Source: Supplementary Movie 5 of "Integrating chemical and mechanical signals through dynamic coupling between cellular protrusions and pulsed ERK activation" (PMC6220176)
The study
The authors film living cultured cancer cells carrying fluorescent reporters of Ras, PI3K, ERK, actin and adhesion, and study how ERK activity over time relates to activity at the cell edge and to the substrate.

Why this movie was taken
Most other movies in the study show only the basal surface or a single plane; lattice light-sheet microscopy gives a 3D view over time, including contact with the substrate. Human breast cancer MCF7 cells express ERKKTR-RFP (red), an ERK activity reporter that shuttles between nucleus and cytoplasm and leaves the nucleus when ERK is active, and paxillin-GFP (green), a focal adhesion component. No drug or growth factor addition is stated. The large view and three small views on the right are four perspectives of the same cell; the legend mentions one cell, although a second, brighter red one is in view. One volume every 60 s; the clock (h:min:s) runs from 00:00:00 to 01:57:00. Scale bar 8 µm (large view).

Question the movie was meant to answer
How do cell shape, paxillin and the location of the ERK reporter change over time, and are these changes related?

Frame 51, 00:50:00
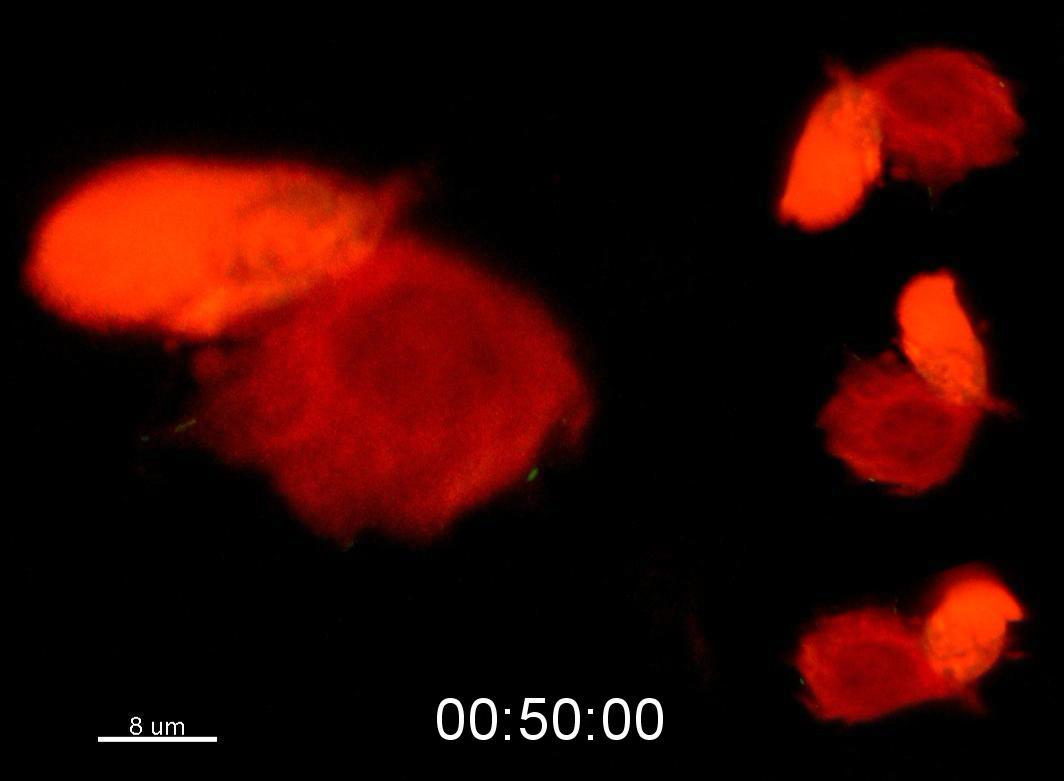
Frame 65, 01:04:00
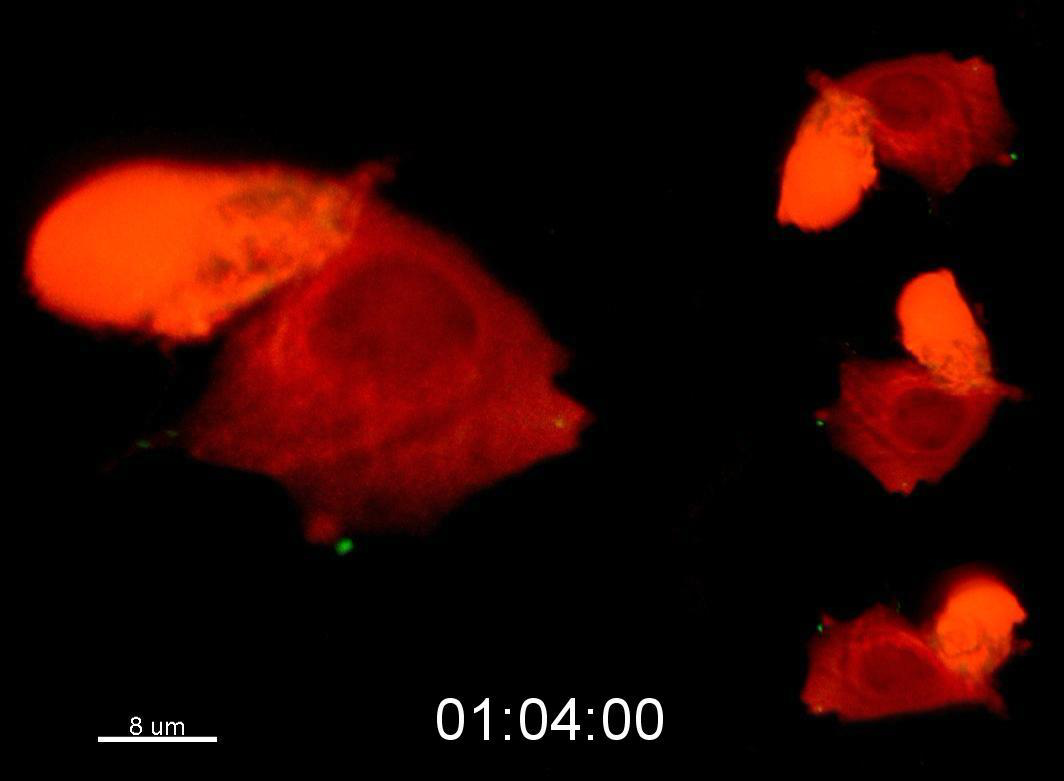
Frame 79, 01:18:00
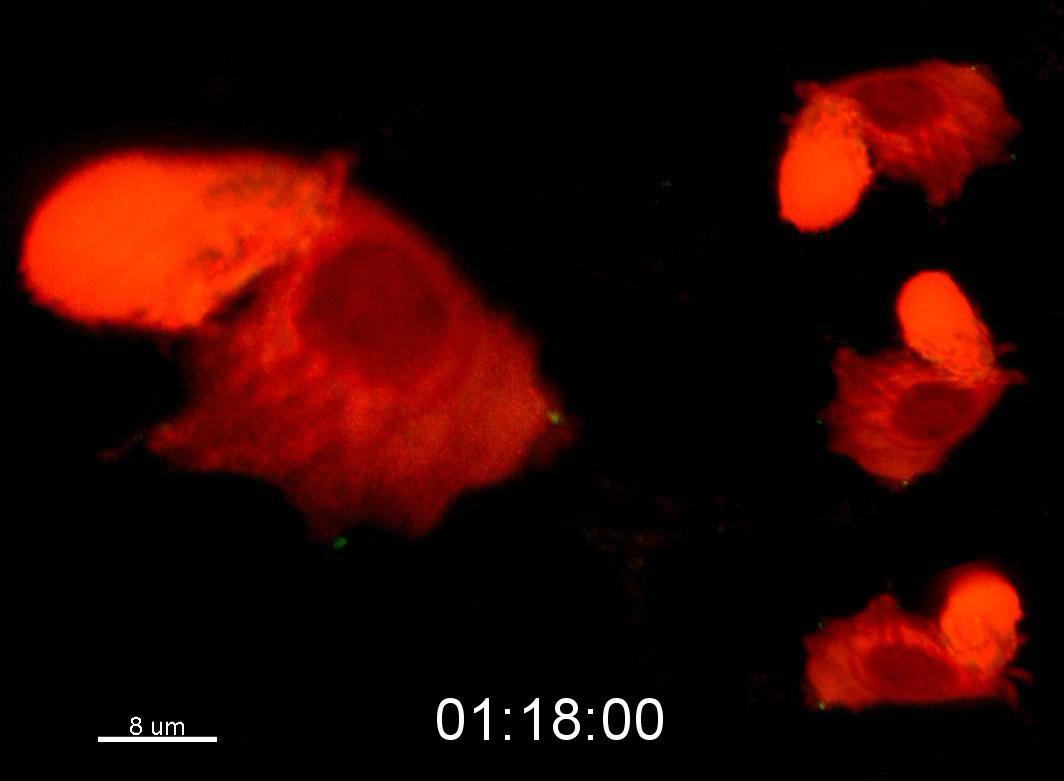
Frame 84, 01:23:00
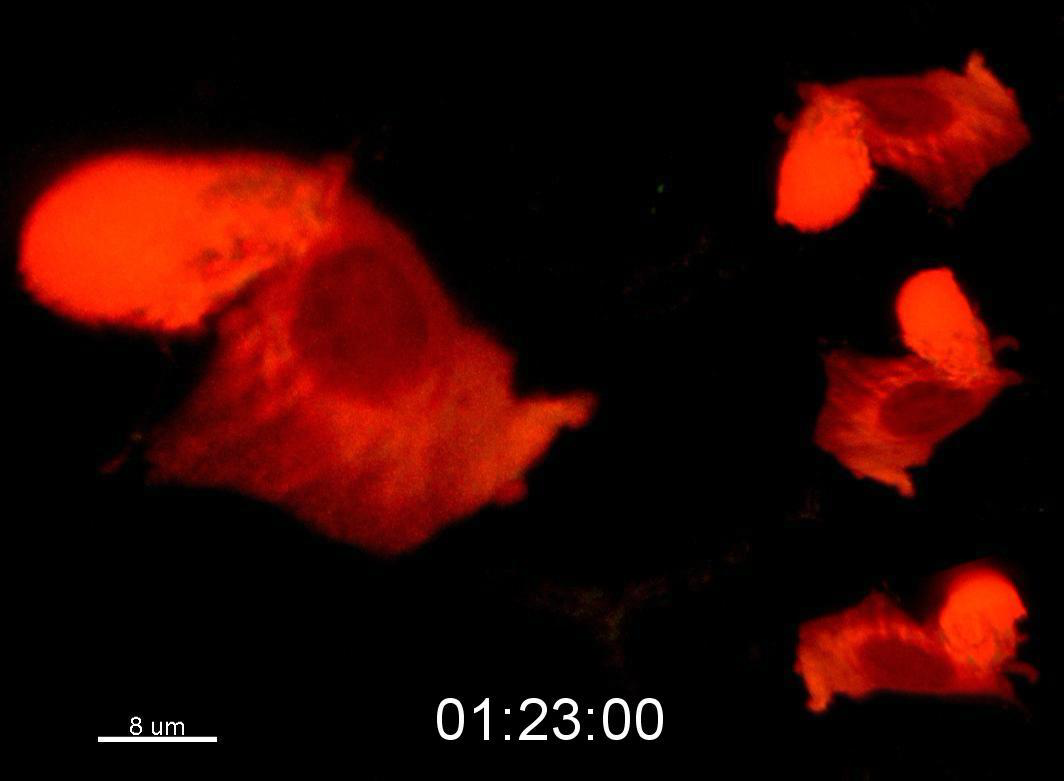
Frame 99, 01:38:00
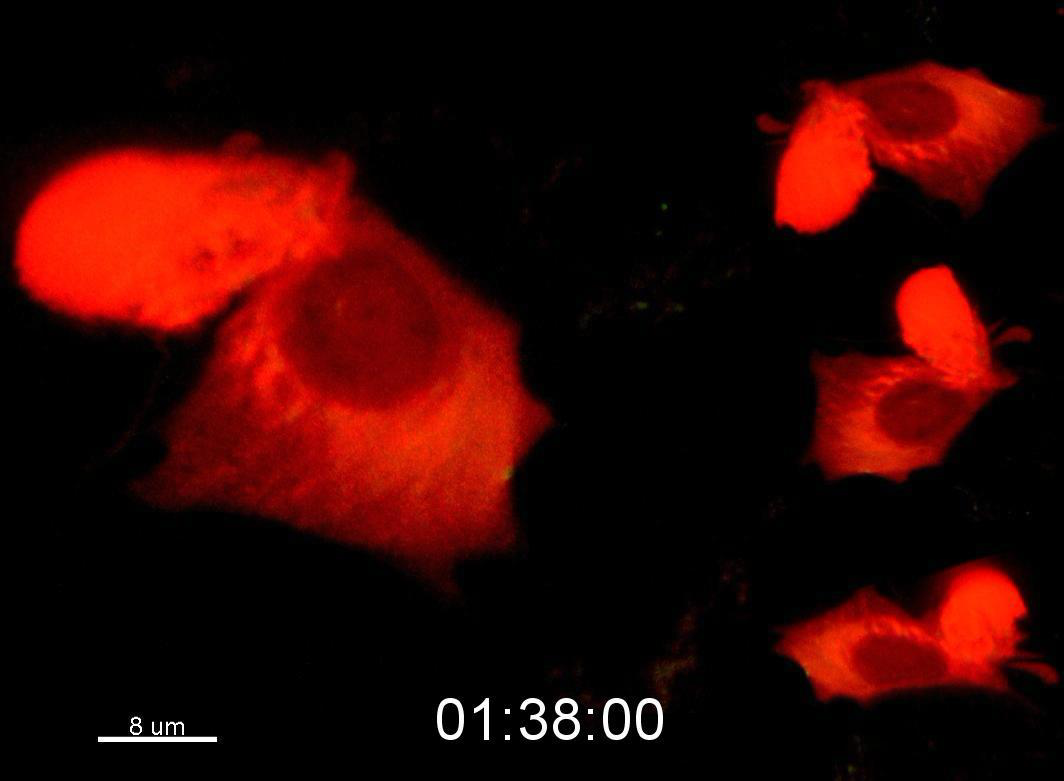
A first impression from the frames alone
Two distant paxillin contacts vanish together as a fold erupts and nuclear reporter drops again. Frames: the bright lower contact and the contact at the far corner are both visible at 78 min and both gone or unresolved by about 80-81 min, though they lie on separate parts of the margin. In the same minutes a thick fold forms, the lower points merge into one corner, the nucleus narrows, and its ratio falls from about 0.8 to 0.7. Inference: this may be one cell-wide switch, in which anchorage is released and cytoplasm flows to one corner, rather than separate local edge events. ERK could promote the release or respond to the new protrusion. The far contact could simply be masked by the fold, but the lower one sits at a dark edge and is harder to hide.

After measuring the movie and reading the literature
Cell grip spots fade as an edge erupts
In one event in one filmed breast cancer cell, two of four small grip points on the edge were clearly lost within a few minutes while a thick fold rose at one corner and an ERK reporter kept leaving the nucleus, but one had been fading for about ten minutes, a third may only be hidden by the fold, and a new grip point formed at once.

First, what cannot be tested. Whether contacts are released together needs the basal planes, more cells with paxillin, and MEK or myosin inhibition. None is available: this is one event in one cell in a rendered film, and none of the three other movies opened carries paxillin.

Cells grip their substrate through small paxillin-rich contacts that come and go as the edge moves. The first reader saw two vanish as a fold erupted and the ERK reporter left the nucleus, and asked whether this was one cell-wide switch.

Of four marginal dots present at frame 77, two are clearly lost by frame 81. The lower one lies on black background and cannot be hidden, but it fades gradually, from contrast 113 in frame 68 to 68 in frame 78, before any fold. The inner left dot goes at 79-80. The outer left dot dips with it but recovers, then fades by about 86. The far dot is steady until frame 80 and unresolvable in 81, just when the fold covers it. All four perspectives lose it together, yet they seem to look from the same side, and a weak spot is seen there after the fold. Meanwhile a new contact starts at the fold base, so the cell is re-anchoring too.

The reporter had been leaving the nucleus slowly for at least 14 minutes. Measured against a ring below the nucleus, the fall is about three times faster in frames 78-82, -0.020 against -0.006 per minute. That speeding up is much weaker against cytoplasm away from the fold (about 0.03 against 0.07) and absent as a lasting step at the far left. Some of it is therefore brightening on the fold side or a shifted nucleus.

Other evidence weakens a switch. With 10-12 dot losses in the film, three within three frames arise by chance in 13-22% of simulations. An earlier reporter fall goes with five dot losses, but spread over 15 minutes, and a strong dot is lost at frame 105 with no exit. In Movie 7 ruffles grow without a sustained nuclear fall.

The paper shows this cell only to 40 minutes, as new adhesive protrusions with reporter exit. That ERK affects adhesion disassembly and edge movement is established.

Most likely this is ordinary adhesion turnover beside a local fold during ongoing exit (about 68%). A mechanical release is possible (15%), an ERK-linked pulse less so (8%). Cause and mechanism are untested.

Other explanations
(1) Cell-wide mechanical release: about 0.15. For: 2 of 4 clear and up to 3 of 4 dots lost at 79-81, red rises mid and right, nucleus moves about 20 px left/down. Against: slow prior decay, recovery of one dot, immediate new contact, left tail stays in place, red area does not fall (133k to 135k, neighbour included). (2) Far contact only masked: about 0.4 for that contact. For: vanishes as the fold arrives; weak spot after the fold; rendering mode unstated. Against: the raw peak itself falls, which a maximum projection would not do. Cannot explain the lower or left dots. (3) Display, bleaching or lost basal planes: about 0.08. For: shared dip of three dots at 79-80. Against: far dot stays bright at 80, neighbour green changes smoothly apart from a small dip at 80 (42.3, 39.3, 39.4, 41.2 in frames 79-82), new dots and substrate debris are visible. (4) ERK-linked release pulse: 0.08; order unresolved at 1-min frames. (5) Ratio step largely geometric or due to fold-side brightening: likely contributes, since the far-left patch shows no lasting step and the 130-deg patch only about 0.03 in 78-82; nuclear core still falls about 6%. Items 2 and 5 can coexist with the others.

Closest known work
Nearest opened: PMC6220176 (the source) couples adhesive protrusions to KTR exit in the same movie. Next: PMC2788567 (opened) states that ERK signalling regulates focal adhesion disassembly, citing Webb 2004; it works by knockdown in DU145 cells, without a per-minute reporter. PMC6635457 (opened): MEK/RSK inhibition slows both edge protrusion and retraction in Cos7. Abstract only: PMC2684528 (front adhesion and rear detachment through paxillin), PMC7159923 (calcium-triggered disassembly), PMC6863396 (membrane tension and rear retraction). What is left as new is only the timing, in one event, of two to three separate dot losses beside a fold and a faster ratio fall.

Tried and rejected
Went against my first reading: I had written that the ratio step is the same size away from the fold. It is not: about 0.03 (130 deg) in frames 78-82 against 0.07 in the ring, and no lasting step at 160 deg; corrected. Far-contact tracking from frame 54 jumped to another spot (far column invalid after 59) and was redone backwards from 80. Dot detection first picked up clock digits. Nuclear outline at frames 60-62 is unstable and ignored. The frame 1-60 ratio uses an interpolated position and is rough. Late haze speckles are not counted as contacts. Ruffle-folding literature search found no closer case.

